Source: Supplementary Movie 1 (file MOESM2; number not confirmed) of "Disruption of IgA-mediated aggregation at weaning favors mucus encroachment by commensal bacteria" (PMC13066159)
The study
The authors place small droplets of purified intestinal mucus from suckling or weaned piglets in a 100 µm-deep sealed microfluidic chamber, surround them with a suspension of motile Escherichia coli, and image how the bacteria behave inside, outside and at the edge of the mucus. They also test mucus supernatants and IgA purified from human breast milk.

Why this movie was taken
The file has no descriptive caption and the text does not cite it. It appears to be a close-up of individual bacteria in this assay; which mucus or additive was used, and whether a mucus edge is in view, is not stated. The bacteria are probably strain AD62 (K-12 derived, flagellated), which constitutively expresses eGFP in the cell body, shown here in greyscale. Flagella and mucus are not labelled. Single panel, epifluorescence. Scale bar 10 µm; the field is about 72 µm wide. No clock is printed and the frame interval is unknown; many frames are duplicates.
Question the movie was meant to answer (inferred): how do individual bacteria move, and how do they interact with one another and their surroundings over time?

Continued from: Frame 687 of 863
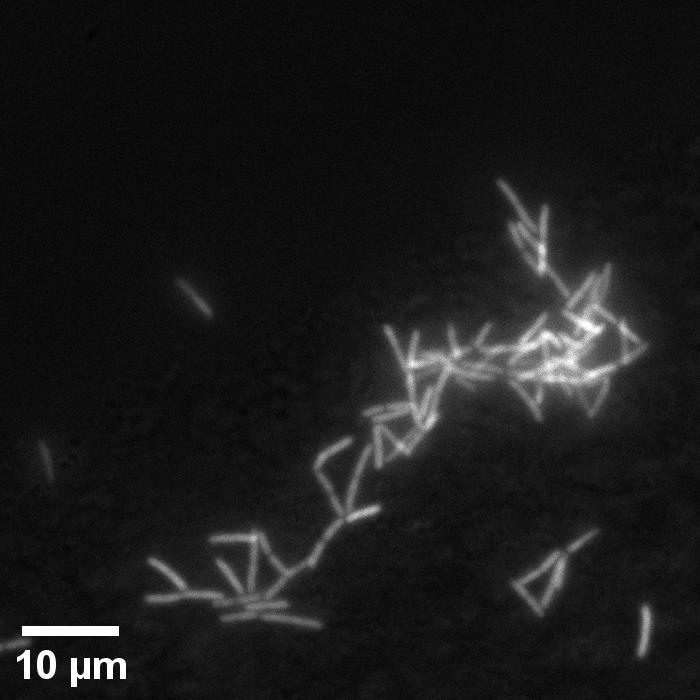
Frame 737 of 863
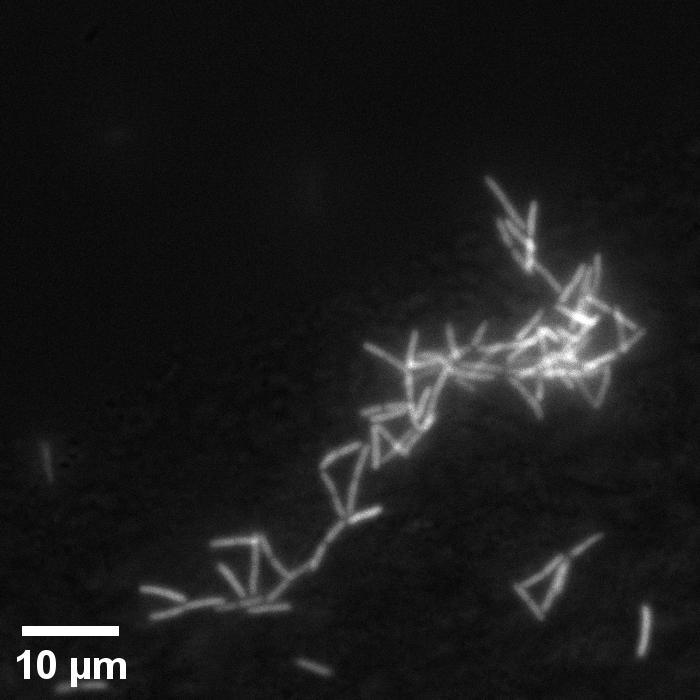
The second span of the bridge now closes after a failed first try. The rod held at its lower end brings its free tip against the bridge rod's upper end, swings clear again, then returns and stays there for roughly the last third of the interval. A flexible hinge would let the cell search for this second contact by Brownian motion or flagellar thrust; lasting closure after an earlier reopening favours adhesion over a passing orientation.

The small cluster loses both end-to-end rods beneath it early. The outer, longer rod then hangs briefly by one pole from the left arm before leaving. The inner, short rod had stayed with the cluster from the start; it now turns and wanders within about 10 µm of it, alone. Even a long-lived contact can therefore break, while most of the core stays joined. A swimmer also comes up against the upper arm's outer rods late in the interval and is soon gone, another encounter without capture.

The upright rod at the large cluster's neck persists, strengthening the case for its capture. The left arm's apex rod falls outward, partly recovers, then falls again. The cluster's right end shifts 1–2 µm while its left junctions barely move, so the framework keeps flexing without breaking.

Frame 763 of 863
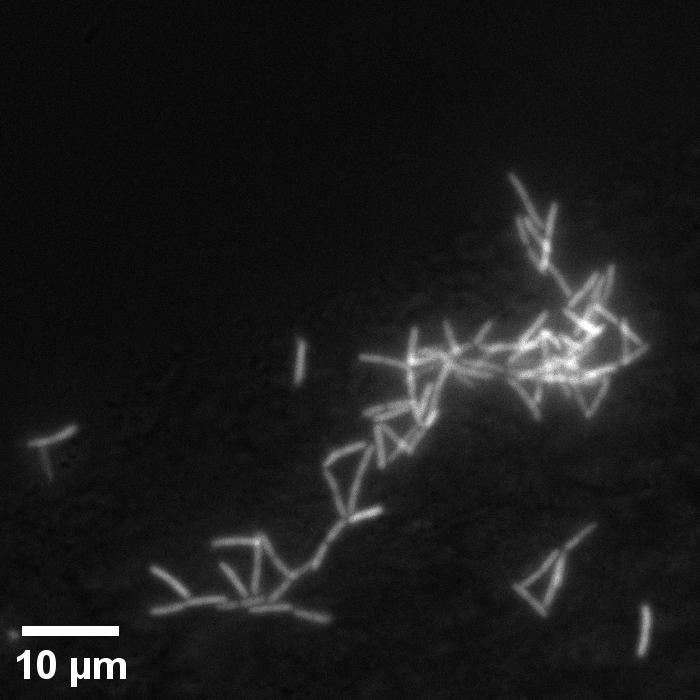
The bridge's second span is now holding. Its free tip stays against or very near the upper end of the bridge rod throughout, so the closure I noted last time is probably adhesion rather than a passing orientation.

The small cluster probably recovers the cell it had shed. The short solitary rod that came loose from beneath it starts about 6 µm below, turns repeatedly as it moves back and forth, then meets the outer rod end to end. Its wandering without a sustained run fits Brownian motion or weak swimming, perhaps in mucus, and shows how a lost member can stay close enough to rebind; the durability of this new contact is untested.

Away from the clusters, a dim, apparently tethered rod is visited by one swimmer, then crossed at its upper end by a rod that remains. It may be seeding another aggregate, although its poor focus leaves a depth gap possible.

The left arm's apex rod rises, then falls almost level. The upper arm sways and briefly defocuses, and the large cluster's right end sinks 1–2 µm with its left junctions nearly fixed, all consistent with flexible links. The triangular chain keeps its shape.

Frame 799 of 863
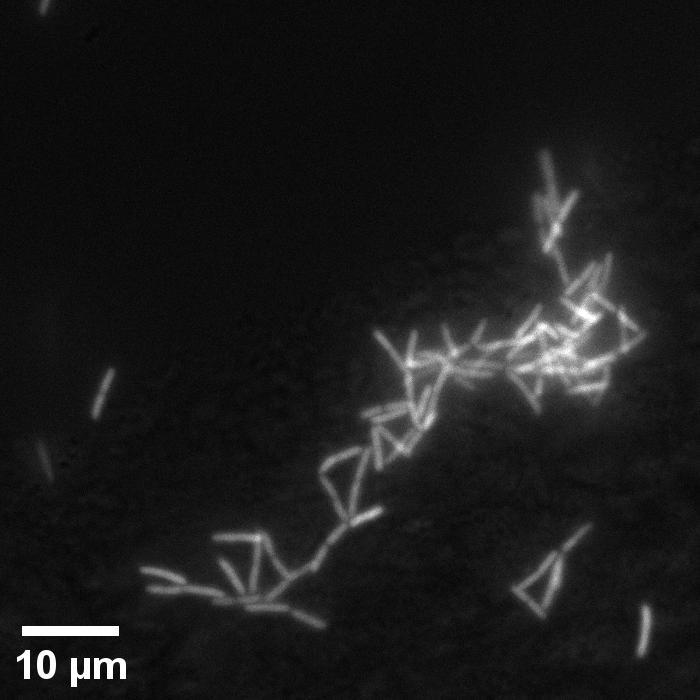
Contacts are now showing different fates. The bridge's second span opens once, its free tip swinging clear of the bridge rod while its other end stays joined, then recloses and holds to the end. This contact is reversible, but the hinged cell finds its partner again. The rod newly joined beneath the small cluster stays attached while tilting, so that contact looks more durable than a passing encounter. The rod crossing the dim tethered cell, by contrast, is gone well before the end, leaving that cell alone; my suggestion that it was seeding an aggregate is not supported.

A solitary rod lingers within a few micrometres of the large cluster's left arm, turning and moving back and forth, then leaves without capture. Proximity alone is again insufficient.

The small cluster's left arm hinges upward by 1–2 µm, its two outer rods drawing closer. Only at the end, the large cluster's right side rises about 1 µm, its upper arm swings upright and partly defocuses, and the left apex rod lifts by about 45°. At the same moment a bright, nearly level rod lies across the long-lived V beneath the right side. The V was normal just before, so this is probably a visitor rather than an opened contact.

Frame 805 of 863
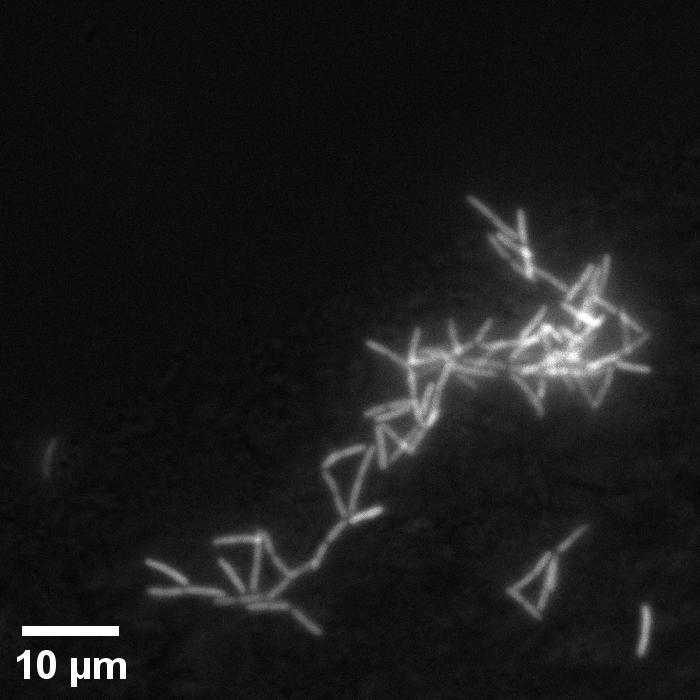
The large cluster has probably captured another swimmer at a junction. The rod that lay across the hanging V is gone and a solitary rod, probably the same cell, appears several micrometres below; it comes back to within a few micrometres, and then a similar rod is held by one end where the V meets the crossbar, its other end pointing outward. It is still there at the end, too briefly to judge how durable the bond is. This again favours multi-rod junctions as capture sites, perhaps because several cells present flagella or linker there. The V keeps its shape once the visitor has moved off.

The upper arm swings outward mostly in one late step, its basal rod tilting by about 30° and its outer rods staying joined and coming back into focus. The left apex rod drops, rises and drops again. Such reversals fit thermal or flagellar forcing on loose hinges.

The dim tethered cell rocks and is briefly met by a visitor, which is soon gone. The closed bridge persists.

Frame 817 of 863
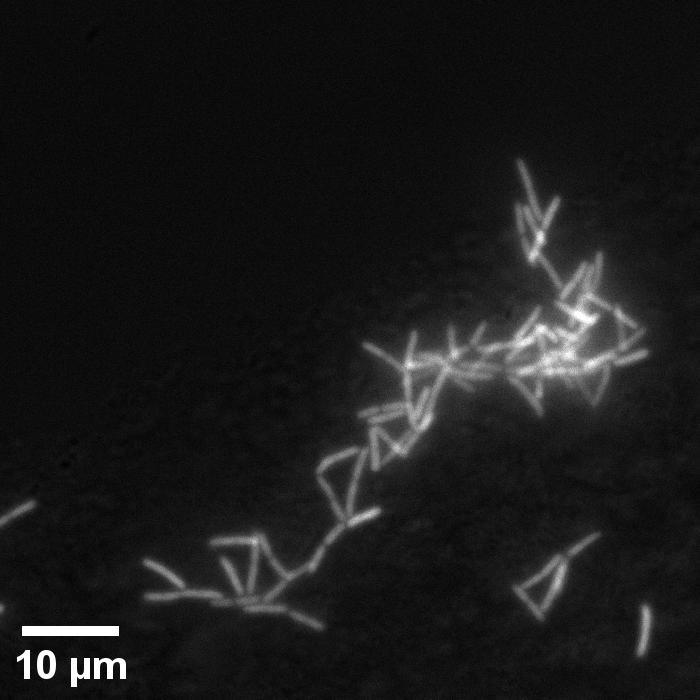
The swimmer captured where the hanging V meets the crossbar is holding. It stays attached by one end throughout and pivots by roughly 30°, from pointing slightly downward to slightly upward. Retention while turning again fits a strong but flexible polar link, whatever the linker.

The triangular chain rocks by several degrees about its lower corner, its single projecting rod swinging about 1.5 µm while the triangle keeps its shape. It has rocked through a similar range all along, before and after its third side joined, so closing the loop did not visibly steady it. Anchoring near the lower corner, by mucus or the chamber surface, probably limits its motion instead.

The large cluster's upper arm swings further: it rises upright, falls outward as its outermost rod dims out of focus, then rises again without losing members. The left apex rod likewise lifts early, then drops. The closed bridge persists. A dim solitary rod sharpens, reaches the field edge and is gone. The dim tethered cell's place is empty from then on, so that cell has probably detached.

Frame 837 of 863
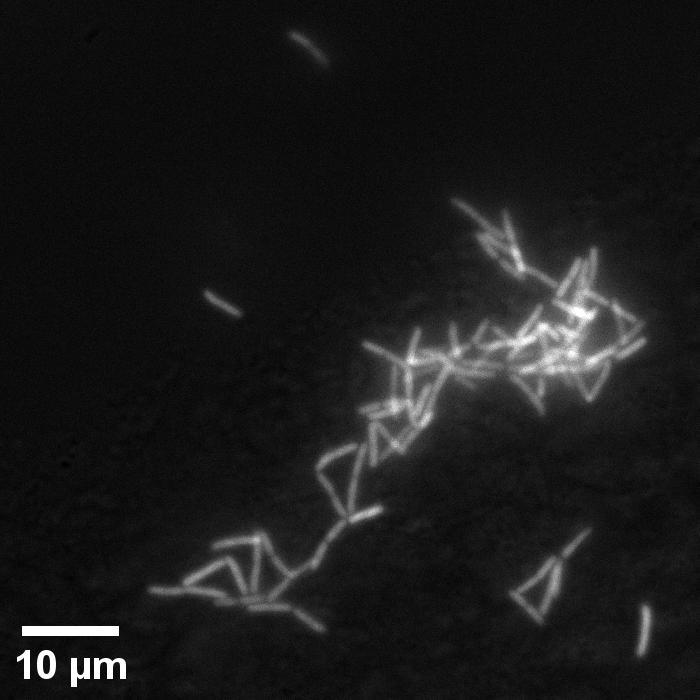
The small cluster closes a new loop by the hinge-and-search mechanism I proposed earlier. The rod standing off its left arm stays joined at its lower end while it swings from outward to upright, back outward and upright again. It then leans inward until its free tip meets that of a neighbouring rod, completing a triangle late in the interval. Brownian motion or flagellar thrust could drive the search; whether this contact adheres is untested.

The large cluster probably gains a cell at its neck. A dim swimmer comes to within a few micrometres of the upper arm and is gone, and a rod then appears at the neck, meeting an existing rod tip to form an inverted V. At the end another upright rod lies beside the left arm, its attachment unproven.

The upper arm briefly tips out of focus, recovers, then falls outward in a late, larger swing without losing members. The swimmer captured at the hanging V still holds and tilts further upward, the bridge loop persists, and the triangular chain turns slightly as a unit.

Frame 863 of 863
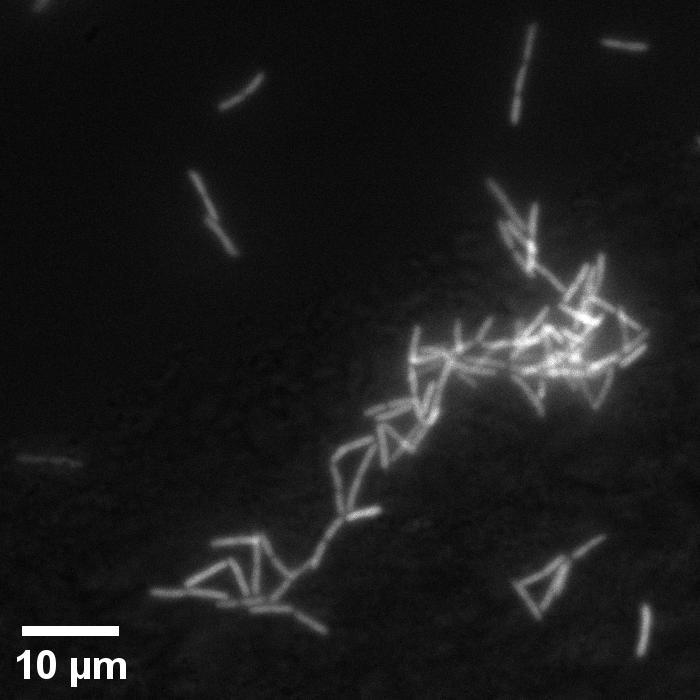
The large cluster probably sheds a linked pair, suggesting that aggregates can supply preassembled recruits as well as capture them. The upright rod beside its left arm probably hung from the long-lived apex rod. It disappears from below before a similar rod appears above, touching the apex rod and pivoting. Both are then gone together, and a bent pair of similar length lies several micrometres outside, straightening as it moves nearly 20 µm farther. It travels roughly along its own axis in steps as long as those of free swimmers, so the pair is probably swimming rather than drifting. The flip and shared departure are inferred; a new swimmer could instead have bound the apex rod. Either way, the apex rod's bond to the cluster apparently broke before its bond to its partner, perhaps under flagellar thrust.

The small cluster's new triangle persists, supporting adhesion, whereas the rod gained at the large cluster's neck is soon lost. The closed bridge again follows the large cluster, its upper end shifting about 1 µm while its base hardly moves. The upper arm rocks and finishes more upright. A long rod parks where the dim tethered cell had been, as if that spot in the mucus or on the surface is adhesive. Single and linked cells now enter the open region, so recruits remain available; the linker is still unidentified.

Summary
Rod-shaped *E. coli* form open aggregates by capturing visiting cells, mostly near their poles, through contacts that hold but pivot. All the main aggregates lie inside a faintly granular region with a sharp edge, probably the mucus margin. No clock is given, so times are frame numbers. At frame 1 two clusters and a zigzag chain were already present. Swimmers met them repeatedly; some stayed, while many left. Held cells swung until a free end met another partner, closing loops: the zigzag chain became a triangle by 409, and the small cluster gained one at about 831.

Early bridges between the clusters failed (after 329, and again around 361–390). A later one persisted from about 409 and moved with the large cluster. Its second span closed briefly, reopened, closed from about 721, opened once more (771–779) and then held. Linked cells also built a long upper arm; one support opened and reclosed before failing for good at about 569, and the arm folded but kept its members. Loss continued: a founding member of the small cluster left at about 691 and probably rebound by 763, and a pair was probably shed by 863. Overall, the two clusters became one flexible network. Flagellar thrust or Brownian motion could drive the swinging; the linker is unidentified.

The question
Largely answered for behaviour, not for cause. In the open region, cells moved mainly along their own axes (53 of 68 followed steps within 30° of the axis) and in all directions, so they swim rather than drift with a flow. None was seen to stay in place there for ten frames, whereas several did in the granular region. Cells bind one another reversibly, and encounters often fail (261, 799). Frames 329–409 show capture, bridging and bridge failure; 469–499 and 559–569 show contacts opening and reclosing. Mechanical coupling is clear: the bridge's upper end followed the cluster closely (r about 0.7–0.98 between 409 and 863, against 0.46 before it attached).

Without the frame interval, speeds and bond lifetimes cannot be measured. Unlabelled mucus and flagella, plus the unknown additive and lack of a control, leave the cause of adhesion unresolved. Mucus, chamber surface, or both could anchor the still cells.

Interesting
1. Contacts cluster near cell poles, yet pivot freely. Adhesive sites may be polar, or flagella may act as tethers. In *Salmonella*, flagellar motility speeds IgA agglutination, probably by driving collisions [PMC10232770]. Confidence: high for the geometry, low for the molecule. Test: label flagella, IgA and mucins, and compare flagellum-less and paralysed-flagella mutants; the paralysed strain would also separate thrust from Brownian swinging.

2. A cell held by one end can lose and remake its second contact, as at the left arm (469–499), upper arm (559–569) and bridge (695–781). Hinged retention may give each bond several chances. The chain rocked as much after closing its loop as before, so loops did not visibly stiffen it. Confidence: moderate to high for the reopening, low for its benefit. Test: track angles and contact lifetimes at known frame rates, or pull clusters with optical tweezers.

3. Aggregates and lingering cells occur inside the granular edge, and few free cells appear behind the large cluster. Mucus may both slow cells and supply linker there, and clusters might block entry. Confidence: moderate for the pattern, low for the cause. Test: label the mucus and map dwell time against distance from its edge, with and without IgA.

4. Multi-rod junctions often retained arrivals (631, 687, 805–837), whereas several cells added to single free ends were lost. Several poles may offer more bonds. Confidence: low to moderate, with few events and counterexamples. Test: score capture and dwell time by contact type over many clusters, correcting for encounter frequency.

